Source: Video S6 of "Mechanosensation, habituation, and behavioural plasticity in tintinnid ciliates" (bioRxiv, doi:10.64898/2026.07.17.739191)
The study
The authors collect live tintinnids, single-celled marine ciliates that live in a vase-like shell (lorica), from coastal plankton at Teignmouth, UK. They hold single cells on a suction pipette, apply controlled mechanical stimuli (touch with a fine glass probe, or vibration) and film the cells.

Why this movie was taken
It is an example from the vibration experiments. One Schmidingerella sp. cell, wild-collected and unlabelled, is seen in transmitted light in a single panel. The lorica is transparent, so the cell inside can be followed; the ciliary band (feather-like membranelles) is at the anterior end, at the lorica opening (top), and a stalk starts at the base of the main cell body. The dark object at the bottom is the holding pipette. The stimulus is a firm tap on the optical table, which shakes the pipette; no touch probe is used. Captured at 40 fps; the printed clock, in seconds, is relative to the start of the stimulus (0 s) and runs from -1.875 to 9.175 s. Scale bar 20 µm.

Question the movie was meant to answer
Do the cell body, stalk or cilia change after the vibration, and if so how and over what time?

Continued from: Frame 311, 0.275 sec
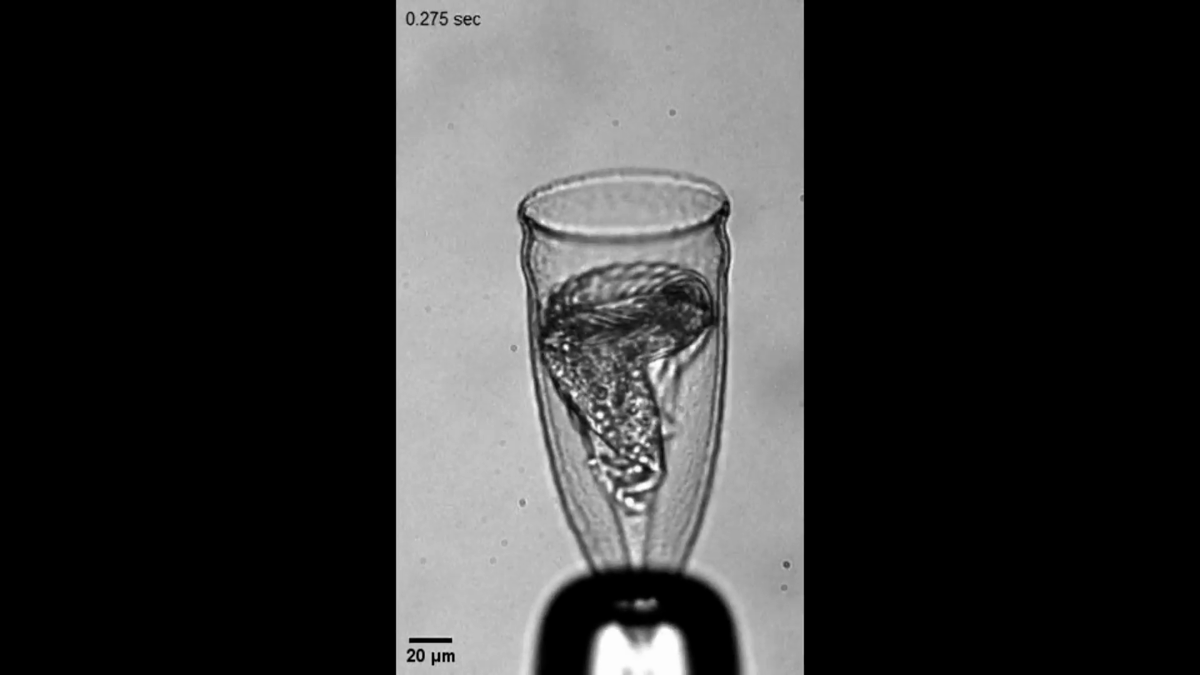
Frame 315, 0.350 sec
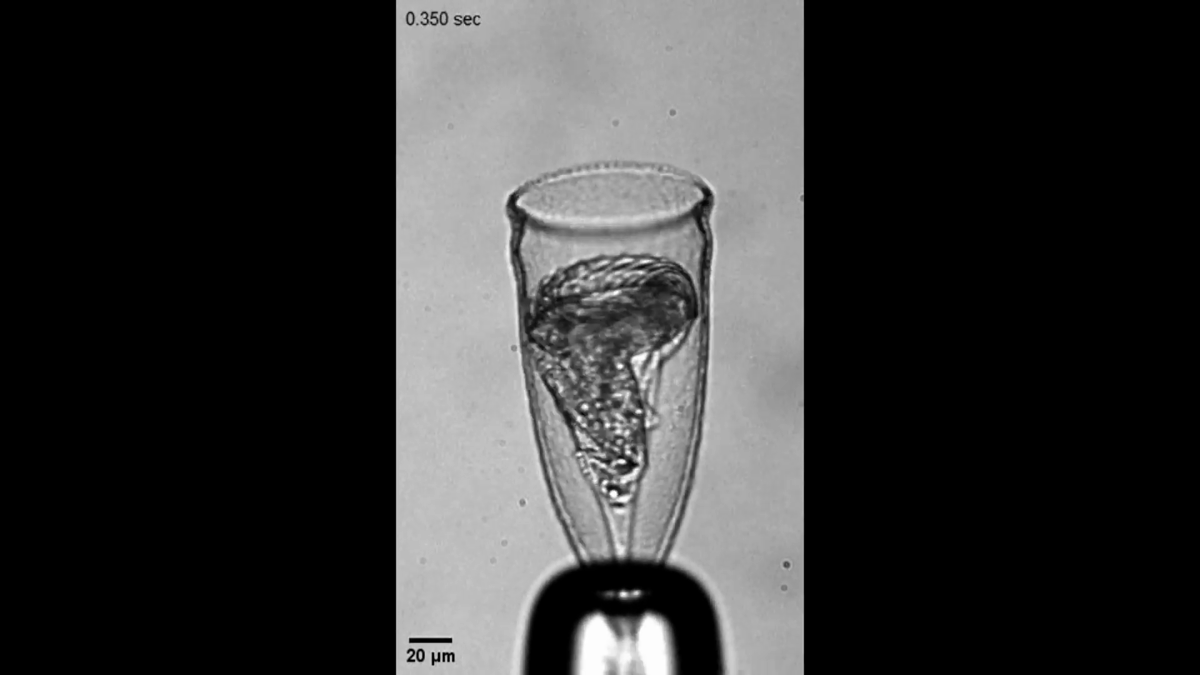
The cell remains fully contracted a third of a second after the tap. The lower end of the body and the folded anterior end keep the heights above the pipette that they had at 0.275 s, within measurement error. The lower stalk is still short and broad, so recovery has not visibly begun.

The membranelles give the clearest evidence yet of arrest. From 0.275 to 0.325 s focus barely changes, and the strands arched over the oral end and those in the dark oblique band stay in almost the same places. A normal beat should have rearranged them, unless it happened to match the sampling. *Vorticella* also stops its ciliary beat during contraction (PMC6189993). By 0.350 s the pipette has swung again and the focal plane has shifted, so the altered strand pattern there is not evidence of renewed beating.

The angular shoulder at the stalk junction persists through this shift, supporting a real surface feature. The bright bars give way partly to a rounded refractile body about 34 µm from the pipette, again probably the bead of the upper stalk. Its place at the bottom of the barred zone favours buckled upper stalk, rather than packed cell contents, as the main source of the bars.

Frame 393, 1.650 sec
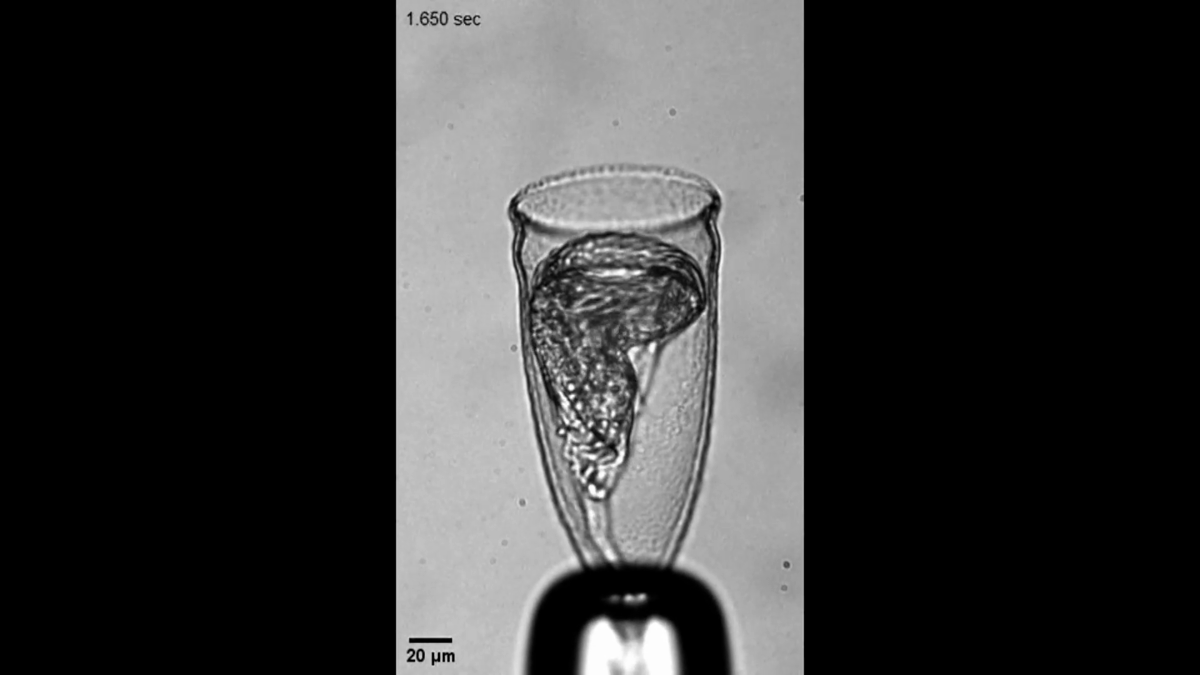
The cell has begun to re-extend, slowly and without reopening its crown. Little moves until about 0.6 s; then the top of the folded crown creeps toward the mouth, gaining roughly 11 µm relative to the pipette by 1.65 s. At about 10 µm/s, this is more than 100 times slower than the withdrawal.

The end of the granular cone rises about 8-9 µm, but the stalk bead only about 3 µm. The crumpled upper stalk between them therefore lengthens first, while the lower stalk barely recovers. The overhanging oral edge also rises only about 3 µm, so the body is tilting as it comes up: the stalk now slants and the cone leans toward one lorica wall. Fast shortening followed by slow lengthening suggests triggered contraction, then gradual relaxation. In *Vorticella*, re-extension follows calcium removal, and elastic recovery of the deformed stalk sheath has been suggested to drive it (PMC6189993); a similar process is a guess here.

The membranelles remain folded inside the lorica. With the shaking now faded and focus steadier, their strands shift only gradually, without clear strokes. Recovery therefore starts with the stalk, before visible ciliary redeployment. The oblique line along the cone persists, further supporting a real cortical feature.

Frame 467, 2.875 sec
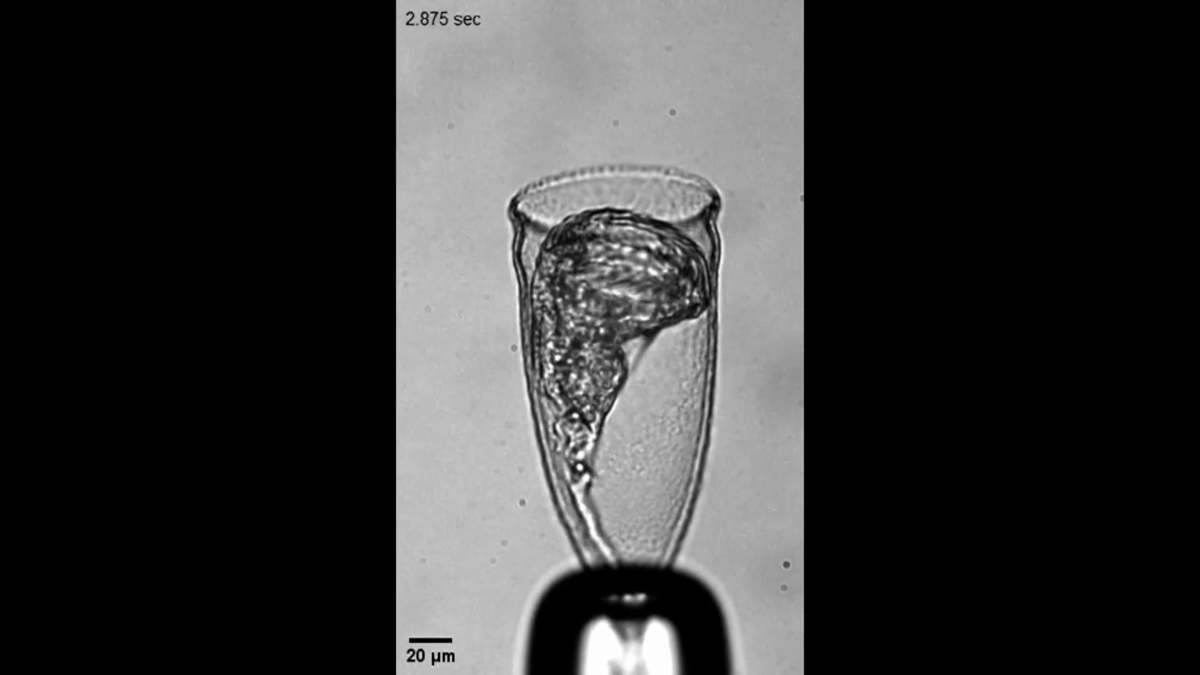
The cell keeps re-extending at a steady, slow pace, and its crown is still closed. The top of the crown gains about another 11 µm by 2.875 s, roughly 9 µm/s, and now overlaps the near edge of the lorica mouth in this oblique view, but no membranelles project outside.

The stalk carries the rise. The lower stalk now joins in: its bead climbs about 8 µm as it lengthens, thins and straightens along one lorica wall, the reverse of its thickening on contraction. The end of the granular cone rises about 12 µm, as much as the crown, so the body is carried up without clear net lengthening. The crumpled zone between cone and bead draws out into a slender, wrinkled neck, now recognizable as the upper stalk, while the bulky contents shift forward out of it. Elastic recoil could do this, with the source of the force unseen.

The membranelle strands slide gradually from a flat stack into a tilted, arched set, which fits slow rotation or loosening of the bundle; clear strokes are absent. A fine strand under the overhanging anterior end shortens in view as the cone shifts, but its identity is uncertain.

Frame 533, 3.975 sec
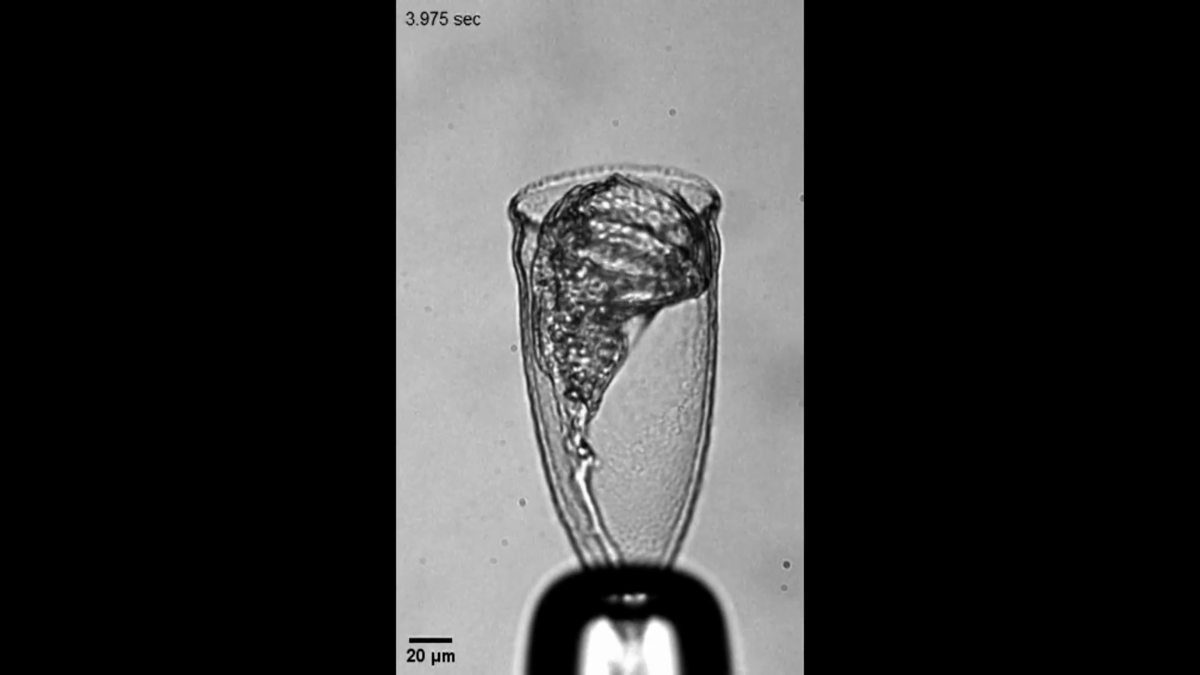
The cell keeps re-extending, and its folded crown now shows the first signs of loosening. The stalk lengthens by another 7 µm or so, while the overhanging oral region rises about 9 µm and the top of the crown about 15 µm. The crown is therefore becoming taller as well as being carried upward. Its rise averages about 14 µm/s, quickest in the last 0.2 s.

From about 3.25 s a dark seam sharpens across the folded membranelles, and the paler dome in front of it deepens steadily. By 3.975 s the dome has become peaked and strands separate along one flank, probably as membranelle tips begin to lift. Slow rotation of the oral end could contribute. None clearly projects beyond the rim, and strokes are still not evident.

The stalk is thinner but kinked just below the refractile bead, so it is probably not under strong tension there. That makes stalk relaxation with elastic recovery more plausible than a hard pull from the crown, though the driving force remains unseen.

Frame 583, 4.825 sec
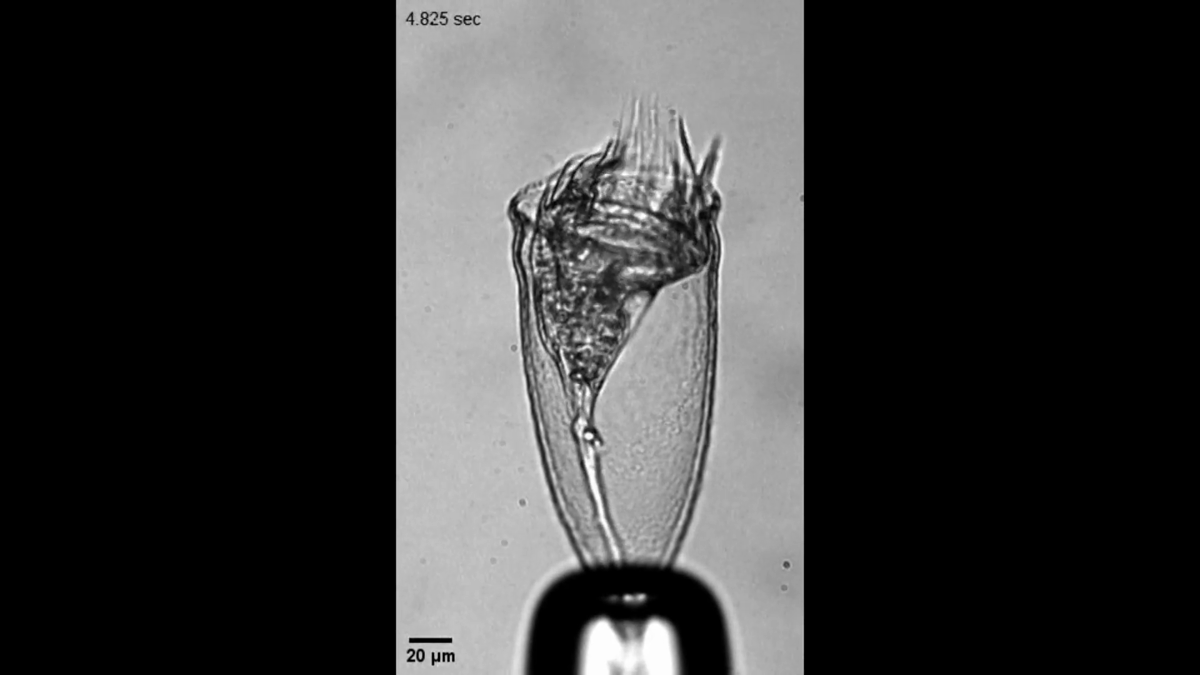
The cell is now reopening its crown: the membranelles swing up from their folded position and emerge through the lorica mouth. Tips at the peak of the dome reach the rim by about 4.125 s and clear it by 4.25 s as a pointed bundle. The bundle then loosens into separate strands, a second group on the opposite flank rises from about 4.4 s, and by 4.825 s some of these plates lean outward past the rim.

The highest tips climb about 39 µm, near 45 µm/s, while the oral region and granular tip rise only 7-10 µm. Emergence is therefore mainly unfolding, and the paler dome was probably folded membranelles. Plates on the other flank remain curved and overlapping, so redeployment is staggered. Faint tips from 4.675 s may be moving, but a coordinated beat is not yet evident.

The stalk straightens at its kink and keeps lengthening at roughly 8 µm/s. Its pace hardly changes as the crown emerges, which favours gradual relaxation over ciliary pulling.

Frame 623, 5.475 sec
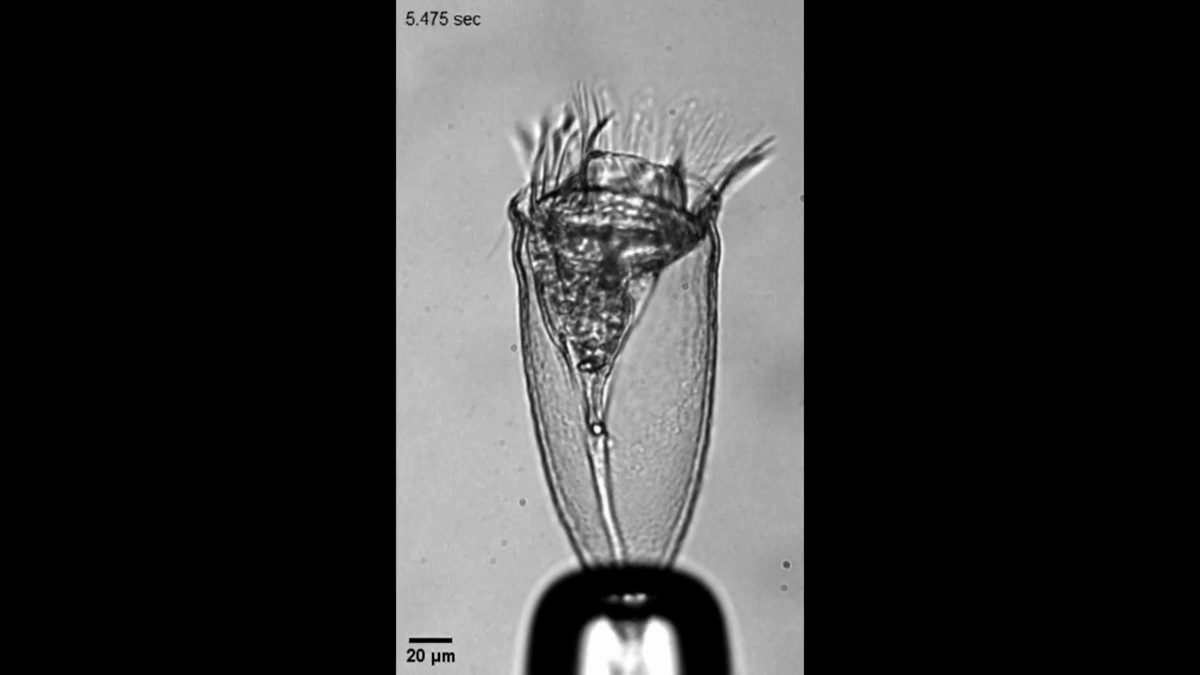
The cell is now spreading its crown, and opening has turned from upward to outward. The leading membranelles on the overhanging side swing about 20-25 µm outward, near 35 µm/s, while the highest tips gain only about 5 µm. The lagging group on the opposite flank, still curved and bunched at 4.825 s, separates from about 5.15 s into upright, spaced plates, so the two sides unfold in sequence. These movements are mostly smooth and one-way, which fits release from folding; a coordinated beat is still not evident.

Inside the ring, a pale, ribbed dome rises about 10 µm and gains a sharp upper edge. Its ribs, and the dark curved plates that bound its sides, suggest inner membranelles still arched together over the oral surface. The outer plates are therefore opening before the inner ones, though exposed oral surface could contribute to the dome.

The overhanging oral edge rises about 7-8 µm, but the end of the granular cone only 4-5 µm, so the body is levelling and extending its front. The stalk straightens toward the lorica axis while its bead rises only 2-3 µm, near 4 µm/s. This is about half the earlier pace, as expected if relaxation is nearing completion.

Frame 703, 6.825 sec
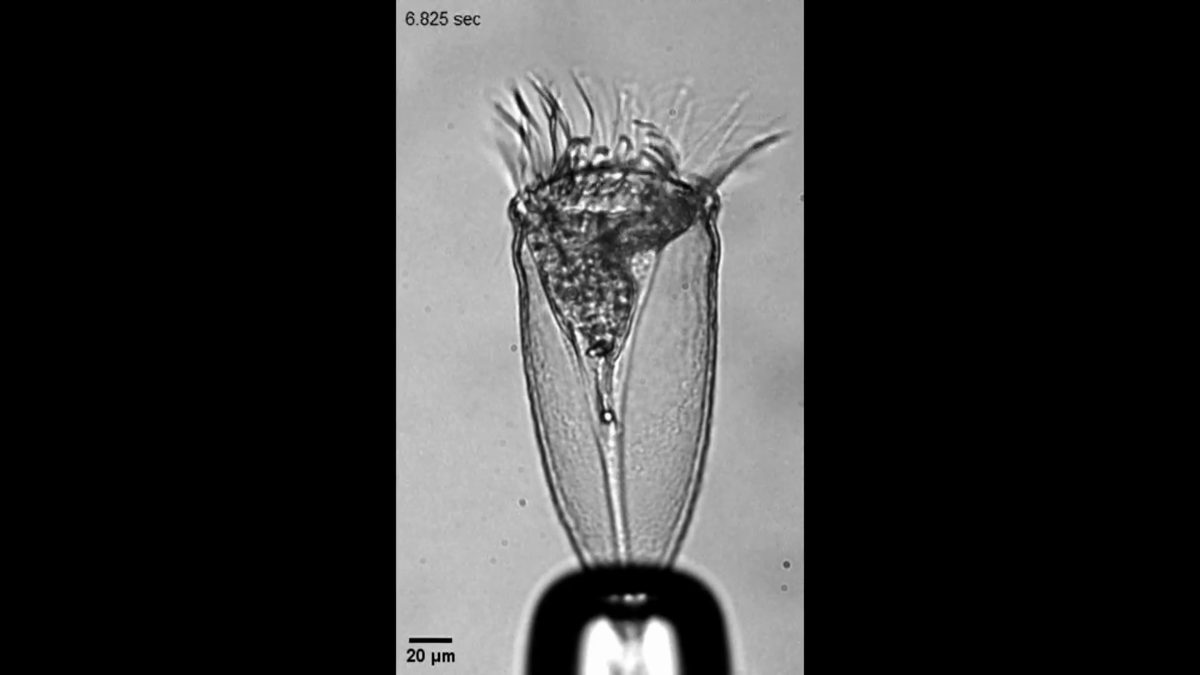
The cell is now freeing the last folded part of its crown. The pale dome inside the ring develops gaps along its upper edge from about 5.7 s, and hooked tips stand out on either side. Between about 6.6 and 6.825 s it breaks more abruptly into separate curled plates, with a stack of parallel arched strands on the overhanging flank. The dome was therefore mainly inner membranelles arched together.

The outer membranelles were already raised and mostly hold their places, leaning slightly further outward. They look almost identical from one frame to the next and are sharply outlined, which fits plates that are open but not yet beating. The inner plates now change shape between successive frames while their outer neighbours stay still. This could be the first active bending, beginning in the last plates to unfold, but no coordinated beat is yet evident.

The stalk straightens close to the lorica axis. The bead rises about 5 µm, slowing from roughly 5 to 2 µm/s, while the end of the granular cone rises about 7 µm. This decelerating approach fits passive relaxation toward a resting length, although its molecular basis remains unseen.

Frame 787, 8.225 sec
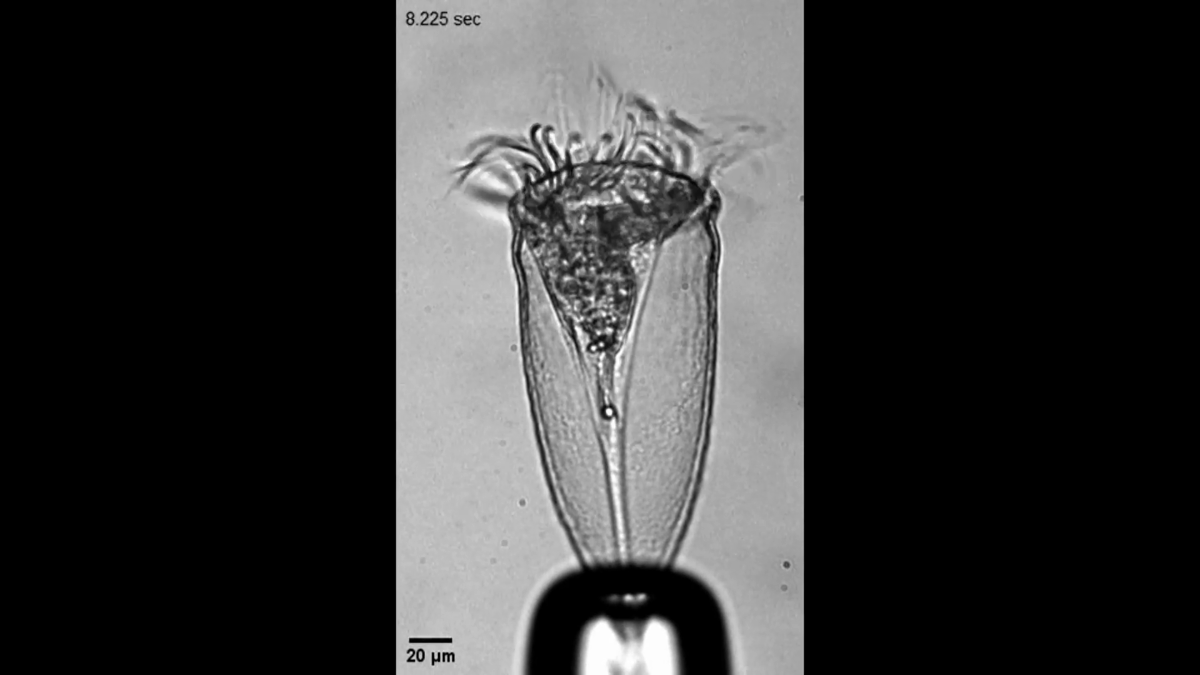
The cell restarts its ciliary beat in this interval, while the crown is still spreading. At first only the inner plates and those toward the overhanging side change shape from frame to frame. The outer plates of the lagging flank join from about 7.0 s and change strongly by about 7.25 s. From about 7.5 s the whole crown repeatedly runs through raised, outstretched and hooked postures, so the beat spreads around the ring rather than switching on everywhere at once.

The postures seem to recur about every 0.2 s, but this slow cycle is almost certainly a sampling effect. Another *Schmidingerella* filmed at high speed in the same study beats at about 36 Hz, which images taken 40 times a second would turn into an apparent 4 Hz. The true rate here is therefore probably near 35 Hz, though about 45 Hz would look the same. The similar crown shapes at 7.975 and 8.225 s are successive apparent cycles, not a held posture.

The lagging flank also finishes opening: its reach moves from nearly upright to past the lorica rim by about 8.0 s, now as part of a beat rather than a slow sweep. The bead rises only about 1.4 µm and the end of the granular cone less than 1 µm. Beating thus returns as the stalk settles, and before the crown is fully spread.

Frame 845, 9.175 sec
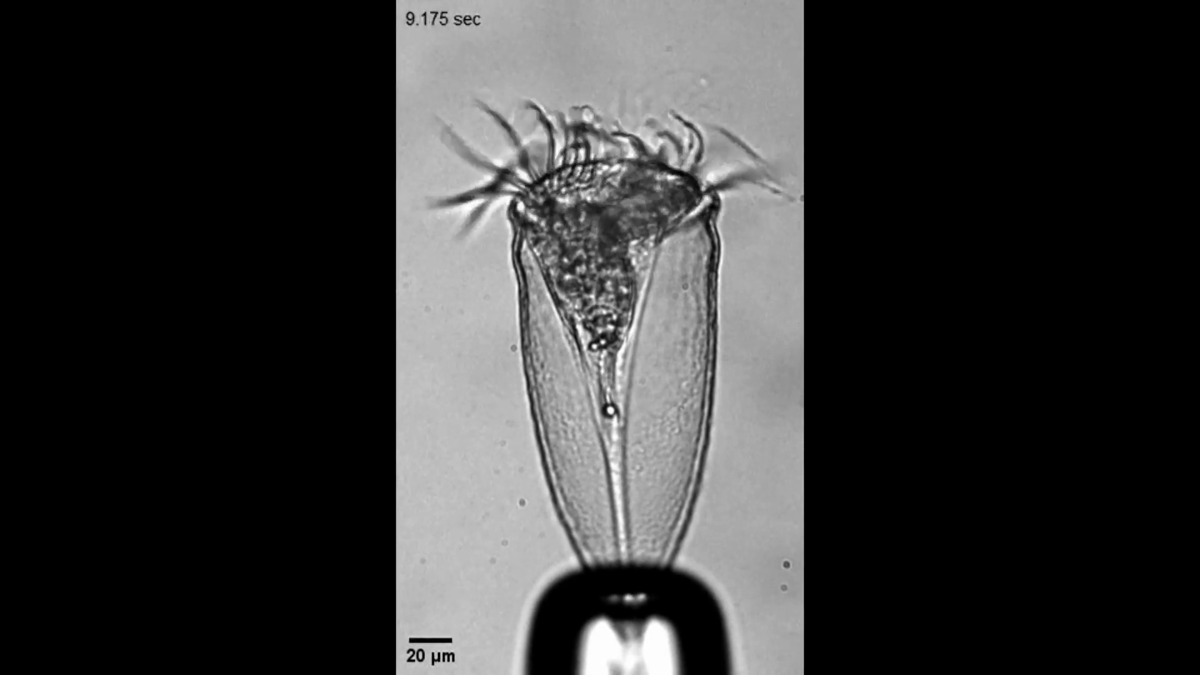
The cell continues a full, crown-wide ciliary beat, now with the body and stalk at rest. Membranelles around the ring keep passing through bent, raised and outstretched postures together, with the same apparent cycle of about 0.2 s and similar change between frames as in the previous second. The beat has therefore reached a steady state rather than starting here. The apparent cycle again reflects a fast beat, probably near 35 Hz, sampled at 40 images per second, so near-matches between frames do not indicate pauses.

The granular tip and stalk bead shift less than about 1 µm. The bead rests about 71 µm from the pipette and the end of the granular cone about 105 µm, compared with 76 and 109 µm before the tap, so the cell is about 95% re-extended.

Vibration alone thus preceded withdrawal within 50 ms, a hold of about half a second, and recovery over roughly 8 s: stalk lengthening first, then crown unfolding, then a beat that returned flank by flank as unfolding finished. Falling calcium might release both stalk and cilia, but that is a guess. The sampling cannot show whether the beat's rate or direction changed just before or after the tap.

